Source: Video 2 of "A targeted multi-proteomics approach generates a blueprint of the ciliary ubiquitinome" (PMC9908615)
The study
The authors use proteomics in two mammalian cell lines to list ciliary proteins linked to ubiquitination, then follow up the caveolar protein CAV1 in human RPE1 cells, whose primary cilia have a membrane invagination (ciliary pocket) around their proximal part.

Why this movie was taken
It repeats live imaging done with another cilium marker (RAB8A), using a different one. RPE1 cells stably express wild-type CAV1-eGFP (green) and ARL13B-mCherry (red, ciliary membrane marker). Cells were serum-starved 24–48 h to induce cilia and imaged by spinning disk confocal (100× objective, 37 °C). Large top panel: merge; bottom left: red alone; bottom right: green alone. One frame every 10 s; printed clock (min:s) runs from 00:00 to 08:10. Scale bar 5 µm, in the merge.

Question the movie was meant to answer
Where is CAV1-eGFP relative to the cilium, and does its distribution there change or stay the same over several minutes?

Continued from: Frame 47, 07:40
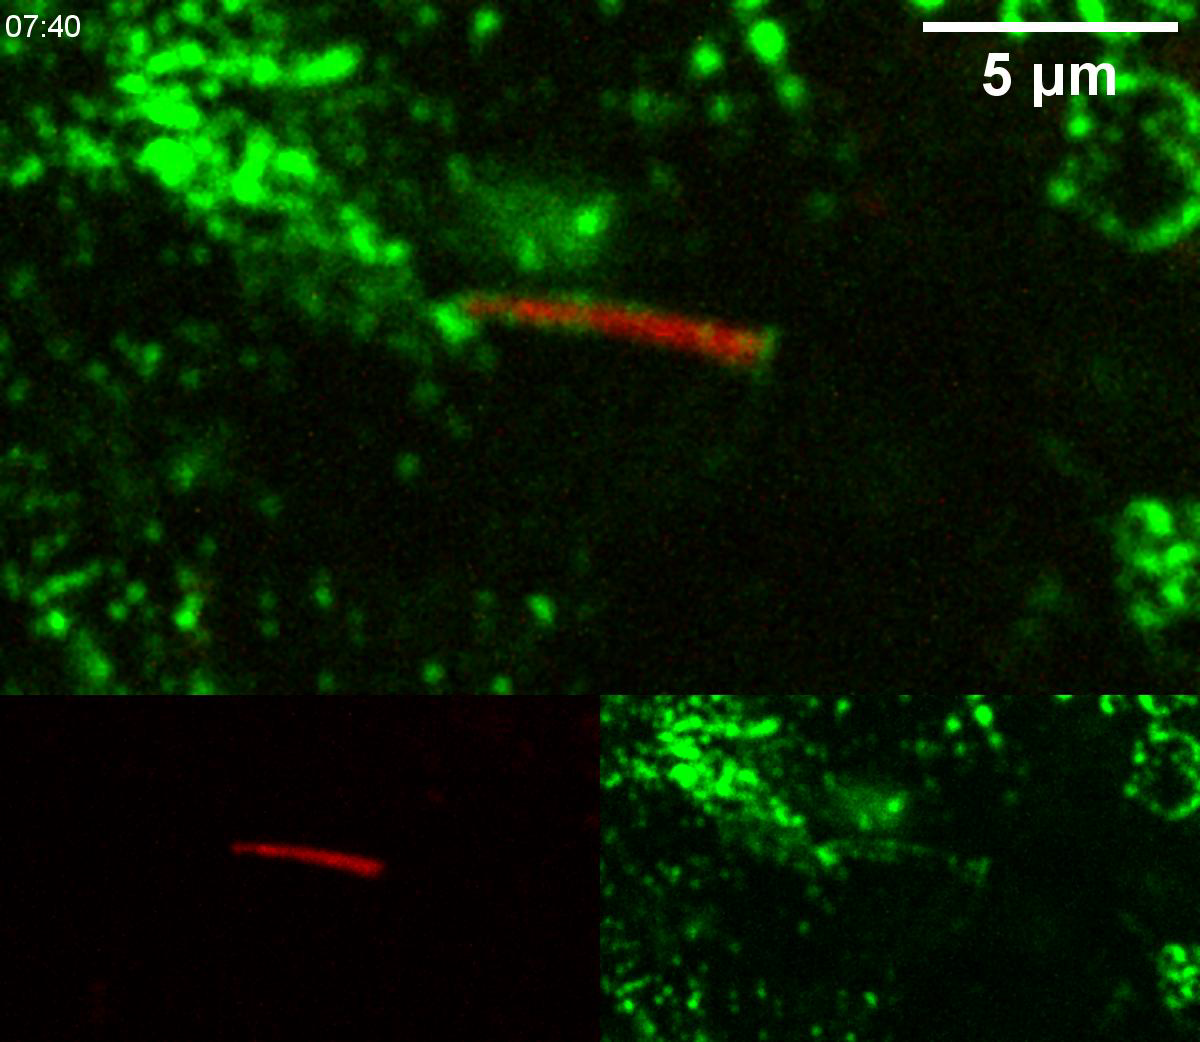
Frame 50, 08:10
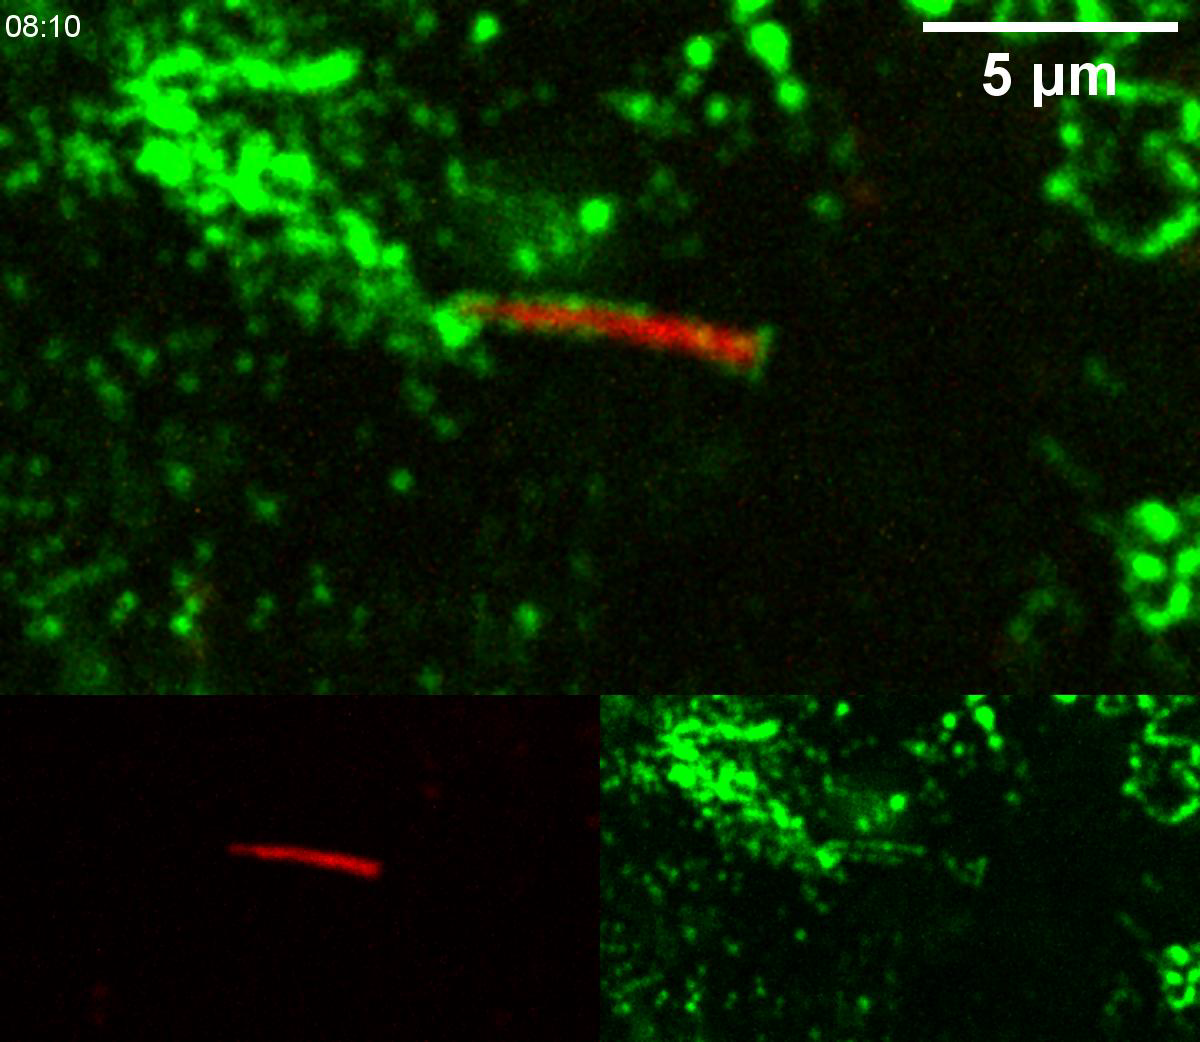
CAV1 keeps its pool at the ciliary base to the end of the movie, and its apparent loss at 07:40 was a change of view. By 07:50 the core is again broad and bright, ARL13B brightens slightly along an unchanged shaft, and strands toward the dense rows re-emerge from haze. This recovery is fast, but from 07:50 to 08:10 the core barely changes, while the strands and nearby puncta shift only slightly.

CAV1 again forms two lines flanking up to the proximal 60% of the shaft, with ARL13B between them, so a pocket sheath remains likeliest there. Beyond a weak stretch, the spot about 1 µm from the far end is still present after the shift, so it is a lasting feature rather than a passing carrier. It and some far-end patches overlap ARL13B, so they could lie above or below the shaft in a sheath, or in the ciliary membrane itself.

Over eight minutes, CAV1 thus keeps the same three sites at the cilium while its extent along the shaft changes and the adjoining membranes remodel. Individual molecules may exchange; photobleaching recovery would test that, and electron microscopy could identify the membrane.

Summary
This serum-starved RPE1 cell keeps a primary cilium whose ARL13B-marked membrane stays about 5.6 µm long for 08:10. CAV1 occupies three places around it: a bright pool at the probable base, faint lines along both edges, and patches or a bar at the far end. All three are found repeatedly, which fits caveola-like CAV1 membranes in a deep ciliary pocket.

Within that layout CAV1 moves. Beads along the shaft creep 0.2–0.4 µm toward the far end between 00:50 and 01:30. One line strengthens from 03:00 to 04:00. The other withdraws between 04:30 and 05:00, from about 1 µm to 2 µm short of the far end, and does not return. A CAV1 spot appears about 1 µm from the far end at 06:20 and stays. Membranes joining the basal pool also change: loops break up and tighten between 02:10 and 03:20, the ring partly fills by 04:00, a mesh loosens by 04:50, and strands open by 07:30. Tubules or caveolar rows are probably remodelling, with some contribution from tilt. Abrupt changes at 00:50, 01:40–02:10, 04:10–04:30, 06:40 and 07:40–07:50 affect distant structures too, so they mostly reflect focus. From about 05:00 the shaft keeps a slight bow of 0.1–0.2 µm. Cilium and pool drift together by roughly 1 µm, and more distant structures by less.

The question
CAV1 lies mainly against one end of the cilium, with weaker signal flanking the ARL13B shaft and at its other end. These three sites persist for eight minutes, so the overall layout is stable: the basal pool is present at 00:00, 01:40, 04:10, 06:20 and 08:10. The distribution along the shaft is not fixed, as the withdrawing line and the new spot show. The movie answers only partly which membrane holds CAV1. Signal outside ARL13B favours the pocket, but CAV1 in the ciliary membrane remains possible, especially for the far-end spot. Focus shifts, gradual fading of both labels and saturated bright areas prevent reliable measurement of amount, and exchange of molecules or events under 10 s would be missed. This is one cilium.

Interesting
1. The far-end CAV1 bar is wider than the ARL13B shaft and often separated from the side lines by a weak stretch (06:20, 08:10). I am confident it recurs, but unsure what it is. In the companion RAB8A recording a similar bar crosses the end of the cilium whose adjoining half is lined by CAV1. The bar could therefore mark the base there, and polarity here is unproven: this far end could be the base too. A centriole marker would settle it. Correlative electron microscopy, or a dye that labels only exposed surface membrane, would show whether the bar is a rim or a cap. In other work RPE1 cilia are often partly or wholly enclosed (PMC4972980).

2. The CAV1 line withdraws by about 1 µm in some 30 s while ARL13B and the far-end bar stay bright, just as the slight bow appears. The withdrawal is clear. Whether CAV1 left, slid along the sheath or rolled out of the plane is a guess. Volumetric imaging, and bending the cilium with flow with and without CAV1, would test this.

3. Far from the cilium, CAV1 outlines a ring about 2.5 µm across and clusters of smaller rings (04:10–08:10). These could be surface infoldings, caveolar rosettes or large endosomes, perhaps promoted by CAV1-eGFP expression; overexpressed CAV1-GFP is known to build up in abnormal internal structures in COS-7 cells (PMC4921483). The rings are clear, but their identity is a guess. Cavin and endosome markers, surface dye, and CAV1 tagged at its own gene would help.

